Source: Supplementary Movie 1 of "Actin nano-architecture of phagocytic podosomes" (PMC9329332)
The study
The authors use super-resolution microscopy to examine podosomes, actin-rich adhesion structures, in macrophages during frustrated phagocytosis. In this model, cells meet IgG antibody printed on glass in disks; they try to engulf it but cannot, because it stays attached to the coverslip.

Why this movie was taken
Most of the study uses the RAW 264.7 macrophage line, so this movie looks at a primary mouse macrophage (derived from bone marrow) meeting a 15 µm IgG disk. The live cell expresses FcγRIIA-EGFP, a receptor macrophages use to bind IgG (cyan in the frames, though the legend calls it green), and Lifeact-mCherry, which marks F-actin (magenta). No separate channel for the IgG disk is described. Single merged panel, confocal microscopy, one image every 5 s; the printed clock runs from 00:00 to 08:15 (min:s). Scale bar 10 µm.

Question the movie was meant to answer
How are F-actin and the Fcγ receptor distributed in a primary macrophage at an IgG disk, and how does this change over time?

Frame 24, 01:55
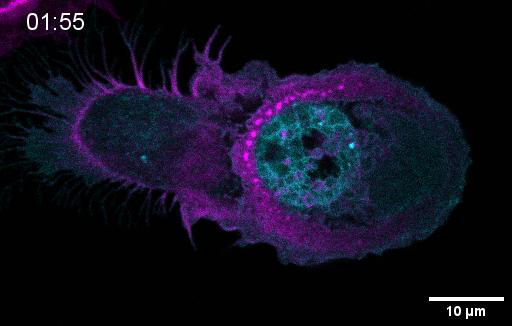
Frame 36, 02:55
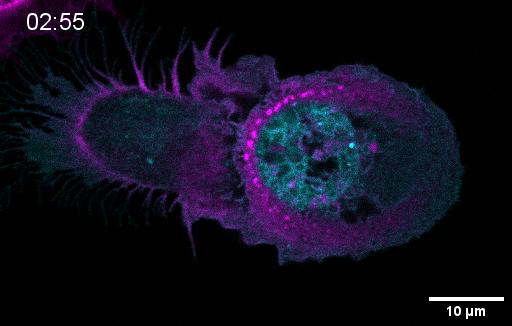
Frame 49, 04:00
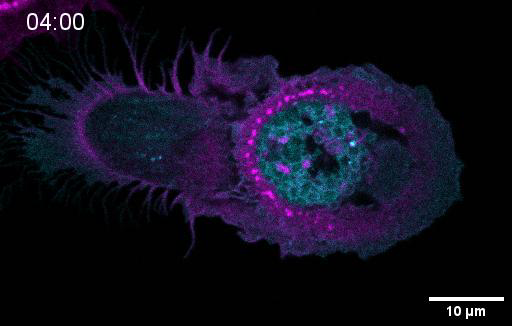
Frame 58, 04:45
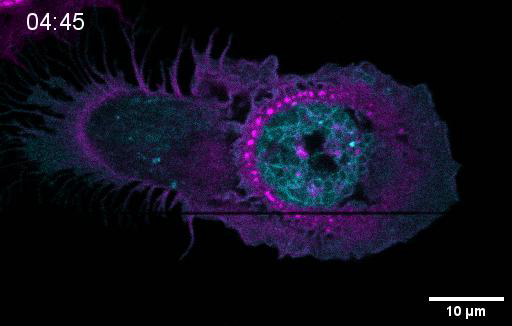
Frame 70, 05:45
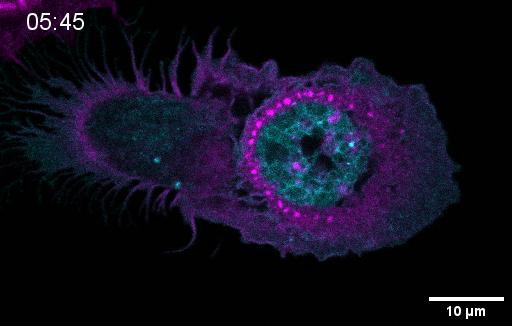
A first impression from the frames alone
Diffuse F-actin sweeps inward from the outer lamella and breaks into podosome cores at the IgG border. Frames: Lifeact builds up as a broad band about 7-8 µm from the disk by 02:55. It crosses an actin-poor zone, reaches the receptor patch between about 06:00 and 06:40, then resolves into cores as the lamella behind it thins. The outer lamella edge has nearly stopped moving by then, so edge retraction alone does not carry the band inward. Knowledge: phagocytic actin is usually described as starting at engaged receptors and advancing outward along the ligand. Inference: the last part of the ring may be recruited from a pre-existing actin network or an inward wave, which the IgG boundary captures and converts into podosomes. The background does not describe this route.

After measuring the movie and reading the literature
Actin front closes inward before adhesion ring completes
In one primary macrophage on an antibody disk (one event in one cell), a diffuse actin front moved about 7 µm inward to the disk border, and the missing actin-rich adhesions of the ring appeared there after it arrived, although whether the front made them is untested.

This is one event in one cell, and the tests that would show cause (z-stack, photoactivated actin, inhibitors) cannot be run on it.

A primary macrophage straddles a 15 µm IgG disk. At first only its left side has a full podosome arc; on the right, a lobe with receptor signal but little F-actin opens onto the disk.

The inward movement is real. Radial kymographs show diffuse Lifeact advancing from the outer right lobe to the disk in the east, north-east and south-east. Due east the crest goes from 7.7 µm outside the receptor patch at frame 49 to 1.0 µm at frame 97, about 2.4 µm/min at its fastest. The cell edge had mostly stopped by 3:00. Lobe Lifeact doubles while receptor signal falls and whole-field Lifeact stays flat, so bleaching or gain does not explain it.

The first description needs correcting. The structure is mostly a filling front: actin behind the crest dims only partly. Also, one punctum stays still as the front passes, and some cores appear outside the patch.

Cores never preceded the front: 0 of 13 sectors, or 0 of 10 at the strictest threshold. The delay depends on threshold and region, from under one minute to about four. But arrival order nearly equals distance from the existing arc's ends, and partial correlations favour arrival or sideways spread according to where the front is measured. Conversion of the front into cores is therefore untested.

The actin-poor right zone shrinks from 172 to 0 µm² while a left one grows from 26 to 159. I favour, at about 50%, a cell-scale rearrangement during migration, with podosomes forming where actin-rich cortex meets IgG. A contracting actin front is a serious rival (30%): its speed matches published macrophage actin rings, and mass-conserving front models of dorsal ruffles also predict an actin-poor region that closes. Bulk flow and focus change remain possible.

The paper uses this movie only to say that primary cells make similar podosomes; the figures I opened (1, 3, 7, 8) do not show this cell, and the authors defer formation dynamics. The three RAW movies do not repeat the event but are not a fair test.

The nearest known result is expanding and contracting actin rings in macrophages on IgG, followed by inward foci forming rings in B cells. What remains new is one front ending at an IgG border where a podosome ring is then completed. Radial kymographs in more cells, with z-stacks, would decide whether it is general.

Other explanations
1. Contracting actin front or wave, ventral or dorsal (about 30%). For: 2-3 µm/min, near the 2.4 µm/min reported for expanding ventral rings in macrophage frustrated phagocytosis; circular dorsal ruffles are modelled as bistable fronts with different actin density inside and outside, mass conserving, that contract and collapse, which fits a filling front with flat total. Against: the crest is modest; no expansion phase is seen; the left-lobe growth needs a separate reason.

2. Bulk inward flow of lamellar actin (about 10%). For: early edge retraction; weak inward texture drift (median 0 to -0.9 µm/min). Against: late edge motion about ten times slower than the front; a fixed punctum. The texture test is weak: added shifts were recovered only coarsely. East texture persistence decays to about 0 by 12-20 frames and 0.3% of pixels are unchanged between frames, so it is not frozen compression.

3. Focus or cell body entering the section (about 10%). Against a pure version: green in the pocket stays about 26-27 units until frame 55, patch stays sharp, gradual directional front. Not excluded.

Rival for the cores (any of the above): sideways spread from the existing arc. Partial rank correlations are split: with diffuse actin just outside the ring, arrival keeps 0.32-0.60 and distance -0.33 to 0.16; with diffuse actin at the ring, arrival keeps 0.02-0.36 and distance -0.08 to 0.63. Undecided.

Rejected: bleaching or display scaling (flat total red).

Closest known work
Nearest: PMC12111861 (opened), review reporting ventral actin rings about 10 µm wide in RAW macrophages on IgG that expand and contract (166 s period, expansion 2.4 µm/min). Same: macrophage, IgG, ring-like actin front, speed. Left as new: one inward front ending at an IgG border where a podosome ring is then completed.

PMC10715734 (opened): B cells; foci leave lamellipodial actin, move centripetally and form actomyosin ring-like structures, N-WASP/Arp2/3 dependent. Same: inward route. Differs: cell type, foci, whole-cell contraction, no podosomes.

PMC5481797 (opened): dorsal ruffles as contracting, collapsing bistable actin fronts. Same: front between actin-rich and actin-poor regions. Differs: dorsal, no IgG border.

PMC9560619 (opened): rosette models from local signalling at IgG disks; mechanism called unknown; no lamellar front in passages read.

PMC13142426 (opened): podosomes reorganise into a phagocytic ring on beads. PMC8585483 (opened): phagocytic teeth move forward with the cup, about 5.6 µm/min, the opposite direction; it cites Kovari 2016 (contraction in frustrated spreading), not opened.

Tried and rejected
Whole-window brightest-peak slope for the east sector (+0.83 µm/min) was wrong because inner spots captured it; used frames after the crest dominates, plus kymographs. Fixed-threshold front failed in 2 of 7 directions. Texture flow: coarse, not decisive. The rho of 0.82 for arrival and core onset shared pixels; separated regions gave weaker, threshold-dependent values. Partial correlations to separate front arrival from sideways spread gave opposite answers depending on where the front was measured. The black-background texture control was uninformative (no signal). Movie 2 is not a matching control.

